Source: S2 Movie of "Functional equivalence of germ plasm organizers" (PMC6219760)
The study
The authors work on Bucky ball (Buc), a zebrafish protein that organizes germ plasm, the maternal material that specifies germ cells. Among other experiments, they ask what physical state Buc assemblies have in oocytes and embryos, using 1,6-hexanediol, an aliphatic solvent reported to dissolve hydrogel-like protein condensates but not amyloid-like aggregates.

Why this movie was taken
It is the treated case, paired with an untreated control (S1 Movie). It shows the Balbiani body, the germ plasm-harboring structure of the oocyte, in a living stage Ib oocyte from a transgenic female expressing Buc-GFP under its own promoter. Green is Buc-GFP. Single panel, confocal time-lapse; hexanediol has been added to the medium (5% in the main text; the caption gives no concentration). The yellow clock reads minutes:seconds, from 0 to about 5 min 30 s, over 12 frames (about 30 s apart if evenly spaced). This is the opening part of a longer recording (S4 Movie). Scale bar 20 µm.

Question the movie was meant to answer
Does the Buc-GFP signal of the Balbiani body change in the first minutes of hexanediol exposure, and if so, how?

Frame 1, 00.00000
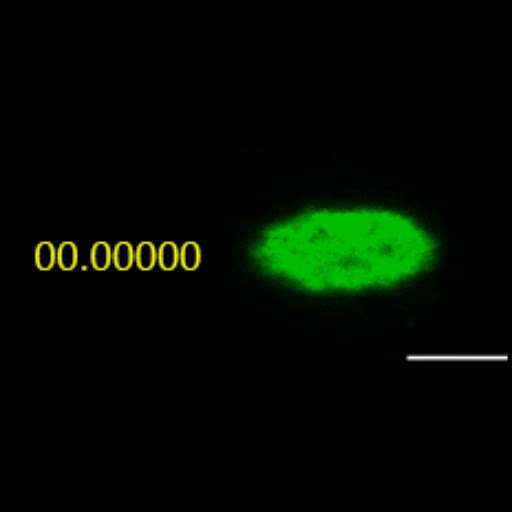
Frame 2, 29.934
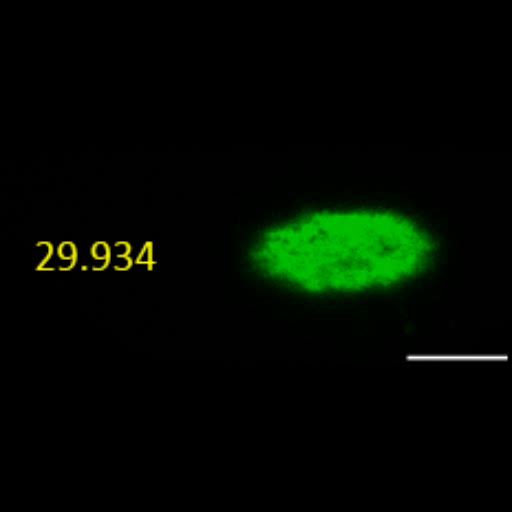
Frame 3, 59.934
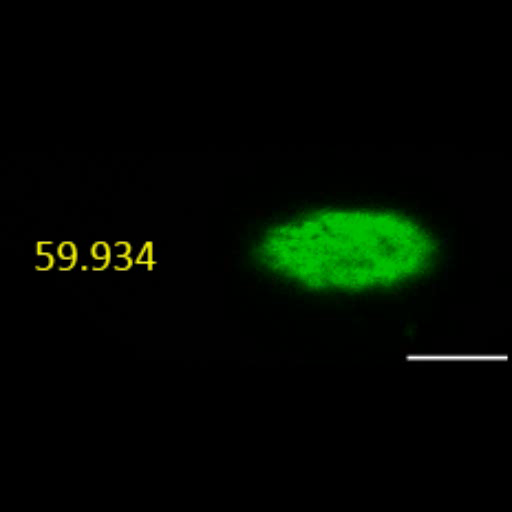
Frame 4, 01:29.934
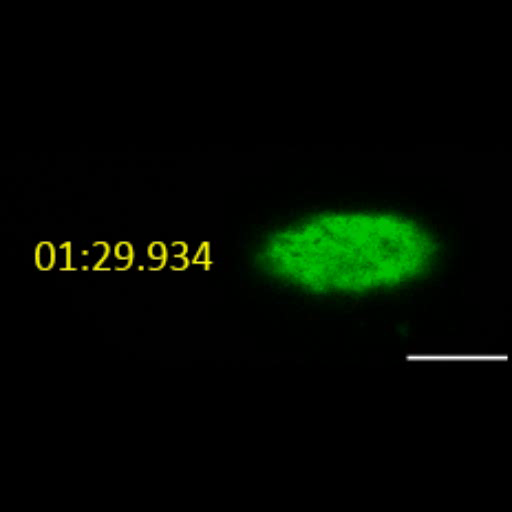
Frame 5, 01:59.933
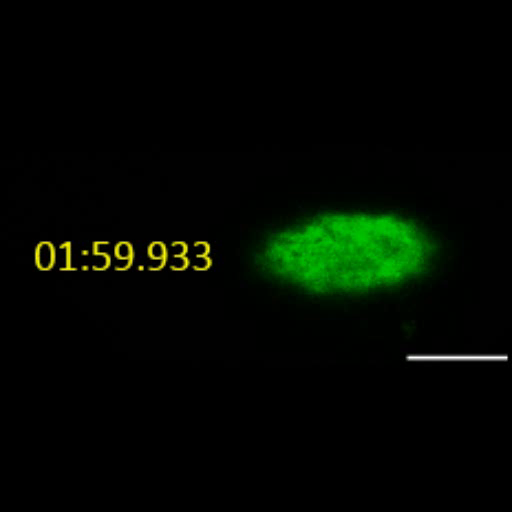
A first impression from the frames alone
Buc-GFP drains from a Balbiani body that stays connected, with no visible released pool. Seen: Buc-GFP falls by roughly 70% by the earlier measurements, while the assembly stays in one piece without rounding, flowing or fragmenting. The surrounding cytoplasm does not visibly brighten. Known: hexanediol weakens many hydrophobic condensate contacts, and the untreated body keeps its outline and rim over a similar time. Inference: Buc probably leaves molecule by molecule from a network that keeps its connections, and is diluted in a very large cell. The missing cytoplasmic signal leaves two alternatives open: GFP dimming in hexanediol, or movement of the body out of the plane.

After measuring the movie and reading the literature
Germ-plasm body dims in hexanediol without breaking up
In the one treated fish oocyte filmed, the germ-plasm body lost at least half of its tagged-protein brightness in hexanediol while staying in one piece, but part of the apparent loss in the first five minutes came from a shrinking, blurring section that later grew back, probably because the body moved relative to the focal plane.

The tests that would settle the cause cannot be run here: there is no z-stack, second label, GFP-only control, unclipped start or second treated oocyte. Everything below concerns 1 treated oocyte (S2, and S4 of the same cell) and 1 untreated oocyte (S1/S3).

The Balbiani body does dim while staying in one piece. Summed signal in the section falls about 74% in 5.5 min, a lower bound because frame 1 is clipped. The number mixes two changes. Mean brightness halves (168 to 80), and the section shrinks by about 47% even when thresholded against itself, with blunter edges and changed texture.

The longer movie partly separates them. After a clock jump from about 5 to 31 min, the section grows to 121% of its starting area, edges sharpen, and summed signal rises from 25% to 46% of frame 1, while mean brightness stays low: 45-46% of frame 1 at matched area. I infer a lasting loss of at least about half the signal, and mostly focal movement behind the reversible shrinkage. Several results do not fit neatly. Area overshoots 100%, area and mean are anticorrelated after the gap, and mean and centre brightness continue to fall for over an hour, so loss was not finished at 5 min. Osmotic swelling or hollowing may contribute. Bleaching alone is unlikely because about 150 later frames are flat. The untreated outline is stable over 5 min, though its near halo rises 10%, its interior is clipped, and its signal and area drop about 17% by 80 min.

The dark cytoplasm carries little weight: full release would add roughly 0.3-1 grey level. Near the body, fixed rings fall while outline-following rings rise, so a local pool is undecided. In the paper's stills from other oocytes, granules lie outside the body at 5% and 10%, with a faint haze at 10%. Exit molecule by molecule is therefore not shown, and GFP dimming remains open.

The source paper already points to the 5-minute drop and to a perforated scaffold left after draining, restored on washout (Fig 5 and S4 Fig). The nearest other paper opened, PMC7939456, shows GFP-tagged bodies vanishing within minutes in 5% hexanediol. What remains new is small: rough numbers, and a caution that a single-plane five-minute percentage should not be read as Buc loss.

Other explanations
GFP dimming by hexanediol, directly or through pH: about 20%, untested. A neighbouring granule brightened 2.2x while the body dimmed, then faded back (6.5, 14.3, 6.4): weakly against uniform dimming early, but its later fade parallels the body and focus could explain both. Washout recovery in Fig 5C fits either reversible dimming or Buc re-entry. PMC10376917 gives only indirect information (yeast).
Focus alone: about 5-10%. Brightness stays low when area and sharpness return; but no z-stack, and the later plane need not be the first plane.
Photobleaching alone: <5%. Early fall 6% per frame; <0.02% per frame over the last ~150 frames. Caveat: that measures the remaining pool, and the clipped control cannot show moderate bleaching.
Transient osmotic shrinkage and re-swelling as main cause of the area change: about 20%. It should concentrate signal and not blur edges, but the final 121% area fits some swelling.
Real reorganisation (hollowing) of the body: about 15% as main cause of texture and area change; late rim/core is 1.4-1.5, but the first-frame value (0.97) is clipped.

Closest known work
Nearest: PMC6219760 (source, opened): the same dimming and persisting scaffold, already stated. It differs in describing granules draining. Left as new: only rough numbers and the caution that the section's area and sharpness recover.
PMC7939456 (opened): 5% hexanediol disassembles GFP-Mx1 nuclear bodies in 4-10 min and GFP-MxA condensates in <1 min; similar timescale, but the bodies disappear.
PMC7898662 (opened): 2.5-10% hexanediol reduces EGFP-coilin Cajal bodies; different body, foci lost.
PMC10376917 (opened): side-effect survey of 5% hexanediol in yeast.
PMC13495786, PMC11760641 (opened by keyword): zebrafish Balbiani body; no passage found on hexanediol treatment.
PMC5082712 (Boke 2016, Xenopus): not available, so not a test; the source paper cites this work for hexanediol resistance.

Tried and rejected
Photobleaching alone (flat late signal). Focus alone (brightness stays low at matched area). Gain change at the gap (brightness continuous; not proof). My earlier statement that loss was complete by 5.5 min: withdrawn, since mean and centre keep falling. My earlier statement that control rings changed by 1-2%: corrected, the near ring rose 10%. Halo rise as released Buc: not accepted, because the two ring measures disagree. Empty cytoplasm as evidence against release: rejected on detection limit. Search for GFP dimming by hexanediol found nothing relevant.

